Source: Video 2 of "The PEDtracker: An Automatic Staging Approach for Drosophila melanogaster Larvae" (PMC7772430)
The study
The authors build a camera and image-analysis system (Fiji and R scripts) to follow single wild-type (Canton-S) Drosophila larvae from egg to pupa over many days, measuring size, movement and the timing of developmental events.

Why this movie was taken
It is an example recording of one larva around the transition from larval stage two to larval stage three. The larva is alone in a round chamber, 1 cm across (about 300 pixels = 10 mm), on agarose-sucrose food with yeast, covered with clear film and glass. The chamber is lit from below by constant LED light, at about 23–25 °C and 60–65% humidity. It is a single greyscale view from a camera, with no stain or fluorescent marker; the larva is the dark elongated object. One picture was taken every 20 s (3 per minute) and the movie plays at 3 frames per second, so 443 frames cover about 2.5 h. No clock or scale bar is printed.

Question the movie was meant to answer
How do the larva's position, movement, posture and appearance behave over the period around this stage transition, and does anything change, and when?

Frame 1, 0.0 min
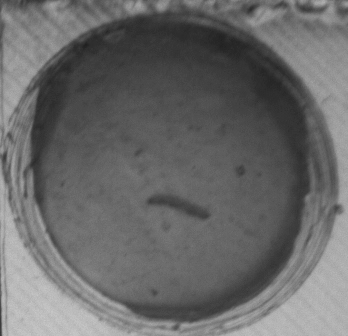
The system is a single *Drosophila* larva near the end of its second stage, a feeding animal enclosed in a cuticle that limits its growth. The larva crawls by passing waves of body-wall muscle contraction along its segments, and it feeds by scooping yeasty food with its mouth hooks. To move on to stage three, it must moult. In *Drosophila* generally, a pulse of the steroid ecdysone from the prothoracic gland makes the epidermis detach from the old cuticle and secrete a new one, along with larger mouth hooks and new spiracles. Feeding and crawling then usually pause before the animal sheds the old cuticle. The recording asks whether position, movement and posture reveal that sequence, and when.

At this moment the larva lies in the open food area, away from the wall, its body extended in a gentle curve. It measures roughly 2 mm against the 1 cm chamber, which fits a late second-stage animal. One end tapers more than the other, but neither mouth hooks nor spiracles can be resolved, so I would not yet assign the head. Its contrast is the body blocking light from below. A single frame cannot separate crawling, feeding or premoult rest; displacement over the next frames will.

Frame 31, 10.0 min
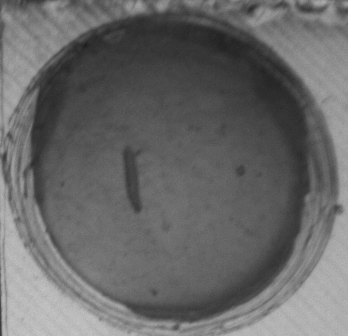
The larva is still actively exploring and probably grazing, so its motor system has not yet entered a premoult rest. It crosses to the wall within the first two minutes, bends its front end there, follows the edge, then turns back onto open food. The tapered end leads the first run, so I would now call it the head.

Back on the food, the larva swings its front end first one way and then sharply the other while its rear stays nearly in place, and the trunk then follows the second direction. In larvae generally, such head casts come from asymmetric contraction of the anterior body-wall muscles and let the head sense organs sample their surroundings before a new run.

Net displacement falls from about 4 mm in the first 100 s to about 2 mm in the next, bottoms out near 0.4 mm while the larva holds its bend at about 5 to 7 min, and recovers to about 1.4 mm in the last 100 s. That dip and recovery fit a feeding or sampling pause rather than premoult slowing. Body length and outline show no sign of moulting.

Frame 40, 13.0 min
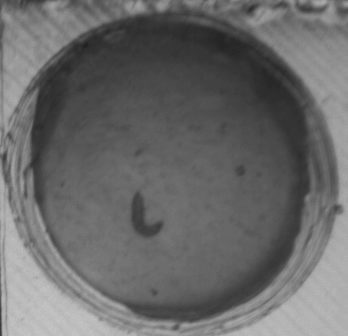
The larva is still searching locally, moving forward in short steps and sampling to one side, so its motor circuits and muscles remain fully engaged. It advances almost 1 mm in the first 40 s, then anchors its rear and stretches a narrowed front end sideways over the food. It next straightens and backs up about 0.3 mm, moves forward again, and folds its front half through more than a right angle to the same side.

This hooked posture is nearly unchanged 20 s later, and the body looks shorter and thicker than when straight. That fits a fluid-filled body whose muscles shorten along its length, with stronger contraction on the inner side of the bend. The larva may be grazing there or turning; mouth-hook movements cannot be resolved, and faster movements could fall between images.

The larva's net shift is only about 1 mm in 3 min, continuing the earlier low displacement. Because it still bends and reverses strongly, I read this as local foraging rather than premoult rest. No cast cuticle is visible.

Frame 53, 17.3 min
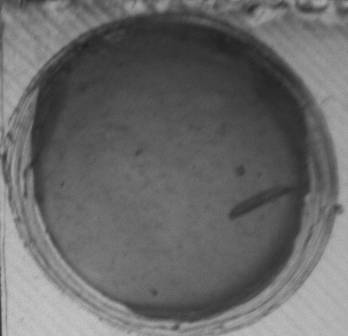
The larva switches from searching locally to travelling, so its crawling circuits are still fully available and the earlier drop in displacement was not the start of premoult rest. It first opens the hooked bend and brings its trunk behind a new, less extreme heading, so the fold included a turn, though grazing there remains possible. It then shifts only about 0.2 mm until 14.3 min, runs about 1.7 mm by 16.0 min, nearly stops for 40 s, and covers another 1.5 mm or so to reach the wall.

The same tapered end leads throughout, supporting its identification as the head. The path keeps curving toward the side of the original fold, probably through small left-right differences in body-wall contraction. The stops may be feeding or sampling; mouth-hook movements remain unresolved.

At the wall the front end is slender and extended but merges with the dark edge, so its length there cannot show growth. The larva shows no sign of shedding its cuticle.

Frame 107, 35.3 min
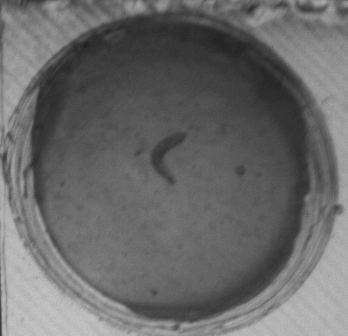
The larva pauses, then returns to wall-following and travel, so it still shows no sustained premoult rest. With its head against the edge, its rear and trunk hardly shift from 17.3 to 20.3 min. Feeding or probing there is possible, and so is a brief quiet bout. The larva then bends along the wall and covers progressively more ground, about 0.7, 1.2 and 2.4 mm in successive 3-min steps. By 29.3 min it is only a dark shape against the edge. Contact sensing probably helps align it with the wall, but this movie cannot test that.

By 32.3 min the larva has left the wall and is back on open food, over 3 mm away. Then local turning replaces travel. One end stays nearly in place while the other swings, reversing the bend into a C by 35.3 min. If the swinging end is the head, as the inward heading suggests, this is another strong cast with the rear anchored. No shed cuticle or clear size change is visible.

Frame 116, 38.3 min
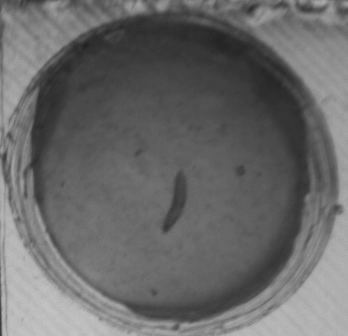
The larva is still foraging locally, alternating anchored head casts with short forward steps, so its crawling and steering circuits show no premoult rest. With its rear held in place it first opens the C by swinging the free end outward. By 36.3 min it has stepped forward and swung that end back. It then bends to one side and partly straightens again, the rear fixed for about a minute until 37.3 min. By 38.0 min it has advanced again and cast to the opposite side, and the trunk is lining up behind that heading by 38.3 min.

The swinging end leads each advance, which supports calling it the head at 35.3 min. The trailing end now looks at least as pointed, so taper alone was a weak cue for the head. The leading tip is slightly darker, possibly from the mouthparts, though they remain unresolved.

The larva gains only about 1.5 mm in 3 min, probably because sampling or feeding interrupts crawling. It leaves no visible cast cuticle.

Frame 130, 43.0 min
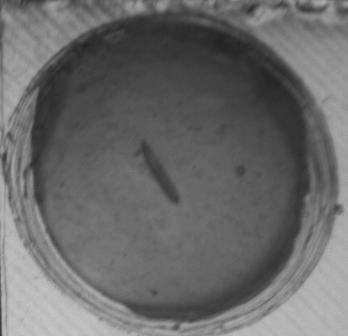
The larva reverses its heading by chaining head casts with short forward steps, so its steering and crawling muscles are still fully working, with no premoult rest. From 38.3 to 40.0 min it keeps bending to one side while its rear follows about 1 mm, ending in a tight hook. It opens the hook by 40.7 min, then swings its front half farther to the same side around a nearly stationary rear. At 42.3 min it casts back the opposite way, and by 43.0 min it has straightened between the two directions and advanced about 0.6 mm. Probably, unequal left-right muscle contraction bends the front, and renewed forward waves bring the trunk along.

The leading end narrows when extended and thickens in the hook, so taper depends partly on stretch. The head now touches a speck that was already on the food, so the apparent fork is not emerging cuticle. Whether the larva is feeding there is unresolved. Net progress is only about 1 mm in 4.7 min, consistent with local search, and body length shows no clear growth.

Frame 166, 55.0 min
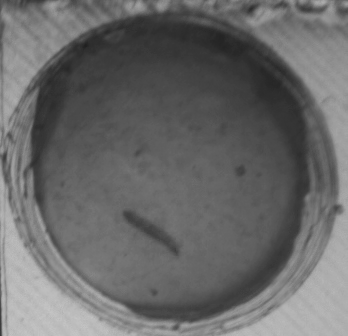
The larva switches from anchored searching at the wall to its fastest travel so far, crossing and recrossing the chamber, so it still shows no premoult rest. It first moves about 3.5 mm to reach the edge by 45.0 min. Its rear then stays almost in place while its front bends along the wall to one side between about 46 and 48 min and points to the other by 49.0 min. Probably, alternating left-right contraction of the anterior muscles lets the head sample both directions, though feeding is unresolved.

From 49.3 min the larva runs. It reaches mid-chamber by 50.3 min, folds sharply there, loops back toward the wall by 51.0 min and arrives at the side wall by 52.7 min. It hooks inward at 53.0 min, then crosses nearly 7 mm of food to the opposite wall in the minute to 54.3 min. By 55.0 min it is heading back across open food. The path adds up to more than 25 mm in under 6 min, which needs repeated, strong crawling waves and several sharp turns.

The speck stays behind on the food, confirming it was not shed cuticle. Body length remains about 2 mm, and no moult is visible.

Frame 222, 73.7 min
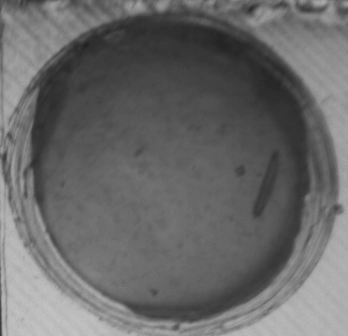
The larva stops travelling almost at once after its most vigorous bout and settles into its longest stillness so far, making this the first good candidate for premoult rest. By 55.7 min it has crossed about 3.5 mm of open food to the side wall and touches the edge with its head. It stays there with only slight movement until about 58.3 min, so its running has already ended.

By 59.0 min the larva has swung its front end off the wall and drawn its trunk up by less than 1 mm. It makes one small slip by 60.3 min and one brief step forward and back near 64.0 min. From then to 73.7 min its trunk shifts only about 0.1 mm, and the narrow front end straightens from a slight bend by 67.3 min. Larvae generally reduce feeding and crawling while the new cuticle and mouth hooks are completed under the old ones, so motor output is probably being suppressed here.

Stationary feeding remains possible, because mouth-hook movements are unresolved. Length stays near 2 mm and no cuticle is shed, so this may precede the moult but does not establish it.

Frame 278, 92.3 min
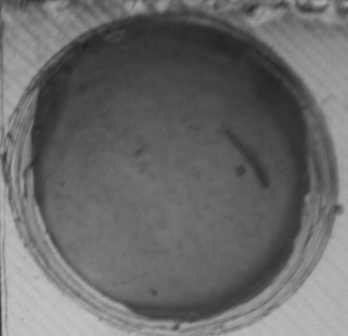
The larva stays in a low-activity state broken by two small turns, which strengthens the premoult candidate from the last note: its trunk shifts only about 1 mm in nearly 19 min. It hardly moves until 76.6 min and creeps about 0.1 mm forward by 80.0 min. By 83.0 min it has shifted its rear about 0.5 mm and swung its head farther, toward the open food. It holds that pose to 86.0 min, hooks its front end sharply at 86.3 min, turns again and then rests, curved, to the end.

Its muscles and steering circuits still work, so it is not paralysed. Probably it drives crawling less often while new cuticle and mouthparts are prepared beneath the old ones. Prolonged feeding remains an alternative.

From 83.0 min the body looks more evenly dark, and the paler midline is lost. After 86.6 min it is also at its longest and slimmest so far, roughly a tenth narrower than earlier in the rest, so it is probably stretched. A slight roll could explain the lost midline, as could moulting, but no cast cuticle is visible where it lay.

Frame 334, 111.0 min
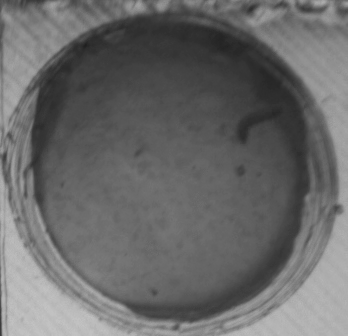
The larva ends its longest low-activity bout with stereotyped forward and backward movements and then crawls away, probably shedding its old cuticle. The front end draws back about 0.2 mm by about 95 min, and the stretched body becomes shorter and thicker. From about 100 to 104 min the front repeatedly shortens and re-extends by 0.1 mm or so. The whole animal then jerks about 0.5 mm forward at 104.6 min and back by 105.0 min, and its outline stays uneven to 108 min. In *Drosophila* larvae moulting from stage one to two, pre-ecdysis consists of anterior-posterior contractions and squeezing waves, and ecdysis runs from "biting" to a final backward thrust [PMC12393706]. This sequence looks similar, although single waves and mouth hooks are unresolved.

At 108.3 min a small dark tip projects in front of the head, joined by a narrow neck. By 109.3 min the larva has pulled back about 0.3 mm and bent, and a dark speck lies where its head had been, on food that was clear before the rest. The old mouthparts are the likeliest source. The larva then moves about 2 mm forward by 110.0 min, stops with its rear on that spot, and by 111.0 min swings its front toward the wall. The separate speck uncovered at its earlier resting place is old debris. Waste or churned food could also make the new speck, so shedding is likely but not proven.

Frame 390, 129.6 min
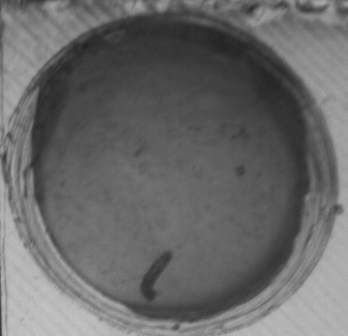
The larva stays tethered to its resting site for several minutes, leaves a new remnant there and then travels widely, which is the strongest sign that it has moulted. From 111.3 to 112.6 min its rear is joined by a thin strand to the speck left where its head had been. Its front meanwhile reaches the wall, doubles back by 113.3 min and casts to the other side by 113.6 min, but its rear remains within about 0.5 mm of the site until 116.6 min. A dark lump beside the rear is visible from 113.6 min. When the larva leaves at 117.0 min, a crumpled, three-lobed remnant about 0.7 mm across lies on food that was clear before the rest. It is probably the old cuticle, worked off the rear as the front pulled in new directions; waste or churned food is less likely to leave a strand, but cannot be excluded.

The larva then covers about 5 mm of open food to the wall in the minute to 118.3 min and moves on along the edge. It pauses from about 120.6 to 121.6 min and reaches the opposite side, nearly 6 mm away, by 123.3 min. It follows and leaves that wall, bends sharply at another part of the edge by 126.6 min, and ends less than 1 mm from there at 129.6 min, after a short trip along the edge and back.

Repeated crawling waves must drive these runs, so motor output is fully restored. The knob at the hooked end now overlaps an older speck, so it is not evidence of further shedding. Length stays near 2 mm.

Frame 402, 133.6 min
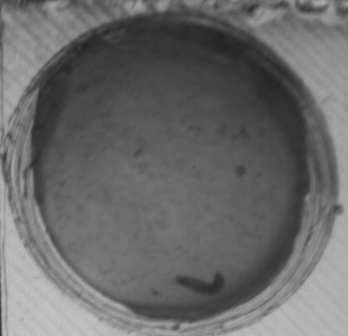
The larva has broken its run into local steering, with repeated head casts, a short advance and a hairpin turn at the wall, so activity continues more than 20 min after its rest ended. The end away from the old speck swings to one side by 130.3 min and partly back by 131.0 min while the other end hardly shifts. That swinging end then leads the advance, so it is probably the head.

By 132.3 min the larva has straightened and travelled roughly 1.5 mm toward the wall. Its head reaches the edge at 132.6 min and is folded back beside the trunk by 133.0 min, while the rear stays nearly in place. By 133.6 min the head has led away in the reverse direction and the rear is the part still bent behind it. Probably, strong contraction on one side folds the front and forward waves then draw the body around the bend; touch may trigger the turn, but this is untested.

The speck stays behind, confirming that it made the rear look hooked and knobbed at 129.6 min. Body length is still about 2 mm. Sustained vigour fits a larva past its moult.

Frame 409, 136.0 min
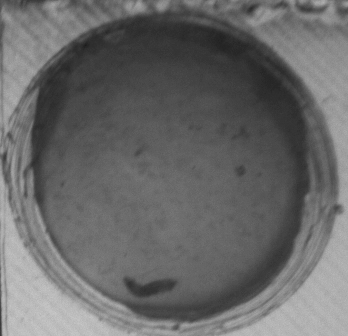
The larva mixes a short pause with renewed advance and steering, so its crawling muscles remain fully active after its rest. It opens its sharp bend and brings the end nearer the old speck onto it by 134.0 min. It edges slightly past by 134.3 min, draws back, and stays within about 0.4 mm until 135.3 min. Probing or grazing could explain this stop, but mouth-hook movements are unresolved.

By 135.6 min the same end leads an advance of just over 1 mm to the wall. It then swings back inward by 136.0 min while the other end hardly moves, as in a head cast from an anchored rear. This leading end is the one that came out of the hairpin turn first, so it is probably the head and the larva has simply reversed its heading.

The speck explains the pointed or forked tip, and length remains about 2 mm. The larva shows no new shedding, and the moult remains probable but unproven.

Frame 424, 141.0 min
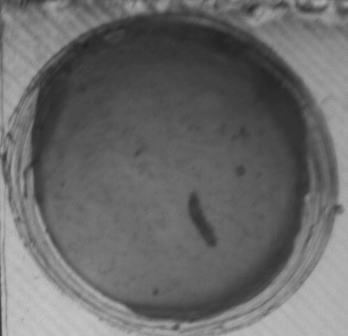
The larva turns from probing the wall to travelling across open food, so crawling and steering are still vigorous 30 min after its rest ended. By 136.6 min it lies across the food edge with one end on the rim. It does not stay there, so I read this as brief edge exploration, not the food-leaving wandering known from late stage three.

By 137.6 min the larva lies along the wall, then runs on and bends sharply inward by 138.6 min. The inward end leads the straightening by 139.3 min, then swings back toward the wall by 140.0 min around an almost fixed rear, so it is probably the head. The larva does not follow this cast: by 140.3 min its front has bent the opposite way, the trunk follows that heading by 140.6 min, and by 141.0 min it is about 2 mm away from the wall. Two opposite casts thus precede the chosen direction, as if the larva compared both sides.

Length remains about 2 mm, and the uncovered speck has not moved. Sustained activity fits recovery from a moult but cannot prove one.

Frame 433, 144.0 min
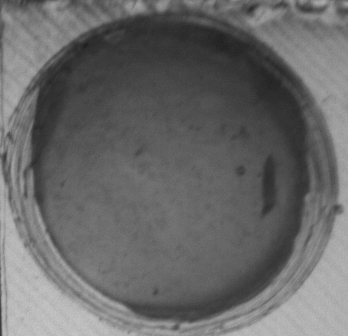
The larva is in sustained travel, its crawling waves now running almost without a stop while it steers repeatedly to one side. Its path adds up to at least 8 mm in 3 min, although the looping course leaves it only about 2 mm from where it began. The slender end leads about 1 mm in the first 20 s, bends to one side by 142.0 min, and the trunk follows that heading by 142.6 min. This strongly supports calling that end the head. Probably, stronger contraction on the inner side sets each bend and forward waves then bring the rear along.

After slowing briefly around 143.0 min, the larva meets the wall at 143.3 min. By 144.0 min it lies about 2.5 mm away, roughly parallel to the edge but on the food, with the presumed head hooked inward. Touch may have helped redirect it, but continued turning could do the same.

Body length stays near 2 mm and the food holds no new remnant. Such vigour fits a completed moult, but the larva travelled strongly before its rest too.

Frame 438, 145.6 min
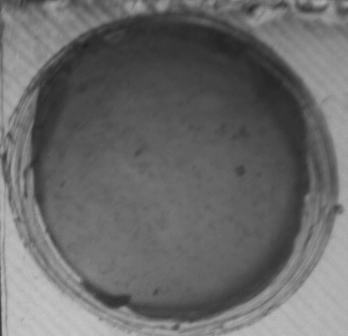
The larva keeps travelling, turning its path at the wall instead of stopping, so its forward crawling and steering still show no return to rest. The hooked end leads away at 144.3 min, which supports calling it the head. By 144.6 min the larva has folded sharply at the wall, and it then runs about 2 mm alongside it by 145.0 min. Its front end crosses the food edge onto the rim by 145.3 min, while its shift slows to about 0.6 mm. By 145.6 min the body has swung back along the edge, slender end leading. Probably, stronger contraction on the side toward the turn redirects the front and forward waves bring up the rear; touch may guide this, but is untested.

The path totals about 7 mm in 100 s. The larva passes over the old speck, which reappears almost in place, so it sheds nothing new. Length stays near 2 mm: this sustained vigour fits a completed moult without proving it.

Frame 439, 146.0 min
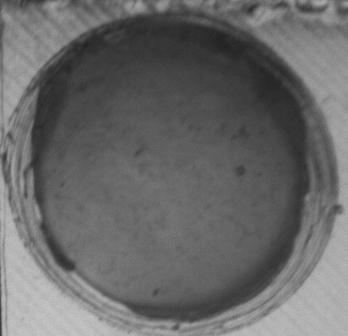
The larva keeps travelling, now in a fairly direct run along the wall, so its crawling waves remain strong about 35 min after the suspected premoult rest ended. In 20 s it shifts about 2 mm, more than its visible length, and its rear leaves the site where its front had been. The slender end stays in front and the blunt end trails, so the heading at 145.6 min held and that end is very probably the head. The body has straightened from its curve and lies flush with the food edge. Probably, many waves of contraction passed along the segments between these two images, with little left-right difference. Contact with the edge may guide it, but this is untested.

The visible body measures about 1.6 mm, but the narrow front merges with the dark edge, so this is not evidence of shrinkage. The larva leaves no remnant behind, and the moult remains probable but unproven.

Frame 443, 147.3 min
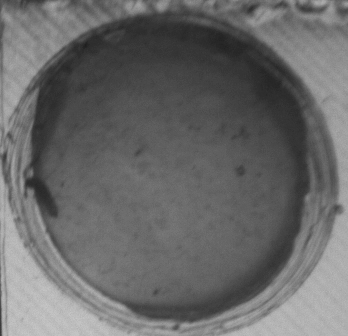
The larva interrupts its wall run for about 40 s, then resumes travel and probes the rim, so it is still active and steering when the recording ends. It backs up roughly 0.3 mm by 146.3 min, and the end away from its heading bends inward until 146.6 min. By 147.0 min the front has swung off the wall around a nearly fixed rear. The larva then advances about 1.6 mm in 20 s and hooks its narrowed leading end over the food edge by 147.3 min. That lead supports calling it the head, though the bent trailing end could itself have been a casting head. Clear of the wall, the body measures about 1.8 mm, so the shorter 146.0 min value probably reflected the hidden front.

Overall, activity fell from about 56 to 109 min and then returned vigorously. A moult is the best fit, with shedding at about 109–117 min, when a speck appeared at the head's resting place and a larger remnant was left behind the rear; that remnant is still in place now. Mouthparts, spiracles and cuticle are unresolved, so waste left after a feeding pause cannot be fully excluded.

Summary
The *Drosophila* larva crawls by segmental waves of muscle contraction, steers by bending its front end, and grows by moulting its cuticle. In larvae generally, ecdysone triggers new cuticle and mouth hooks, and feeding and crawling drop before shedding.

From 0 to 49 min this larva alternated open-food runs, wall-following and anchored head casts, with only short pauses. From 49 to 55.7 min it travelled hardest, about 30 mm of path, crossing the chamber several times. It then stopped abruptly by the side wall. From about 56 to 109 min it stayed there with only creeps and small turns, and was longest and slimmest at about 87–95 min. Small front-end contractions from about 100 min and a jerk forward and back at 104.6–105.0 min preceded a backward pull at 109.3 min that left a dark speck where the head had been. The larva then moved forward but kept its rear at the site until 116.6 min, joined by a thin strand, and left a remnant about 0.7 mm across. From 117 min it ran widely again, with brief pauses, to 147.3 min. This is probably premoult rest followed by ecdysis.

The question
The movie answers this well for behaviour. Position and movement change clearly: wide ranging ending in a burst at 49–55.7 min, near-stillness to about 109 min, local turning around one site to 117 min, then wide ranging. Posture changes from frequent hooks and casts to a long-held, extended shape, and back to strong bending. In appearance, the larva becomes long, slim and evenly dark during the rest, and shorter and stouter afterwards. Length stays near 2 mm apart from this stretch, so no growth was measurable.

The best estimate for shedding is about 109–117 min. Mouth hooks and spiracles are unresolved, so the stage change is inferred.

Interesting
1. The larva probably left its old mouthparts and cuticle at the resting site. The speck appears at 109.3 min, and the larger remnant is exposed at 117.0 min and persists to the end; neither is on the food before the rest. The order, backward pull and then escape forward, resembles the final backward thrust described for larval ecdysis [PMC12393706]. Waste or churned food is the main alternative; confidence is moderate. Recovering the remnant and looking for second-stage mouth hooks would decide.

2. The larva's rest is interrupted by small turns, suggesting that crawling is gated down while steering remains available. Confidence is moderate for the behaviour and low for the cause. Faster, sharper imaging of mouth hooks, with calcium imaging of motor neurons in staged larvae, could separate moulting from feeding.

3. The larva runs hard just before and after the rest. The authors' recording of the stage one to two moult shows the same order: a travel burst at about 58–63 min, some 40 min of near-stillness broken by one relocation, then renewed running and a new dark patch near the resting site. Matching food debris suggests the same chamber, so this may be the same animal. The larva may seek a moulting site, then food. Confidence is moderate for the pattern and low for its purpose; many larvae aligned to confirmed ecdysis would test it.

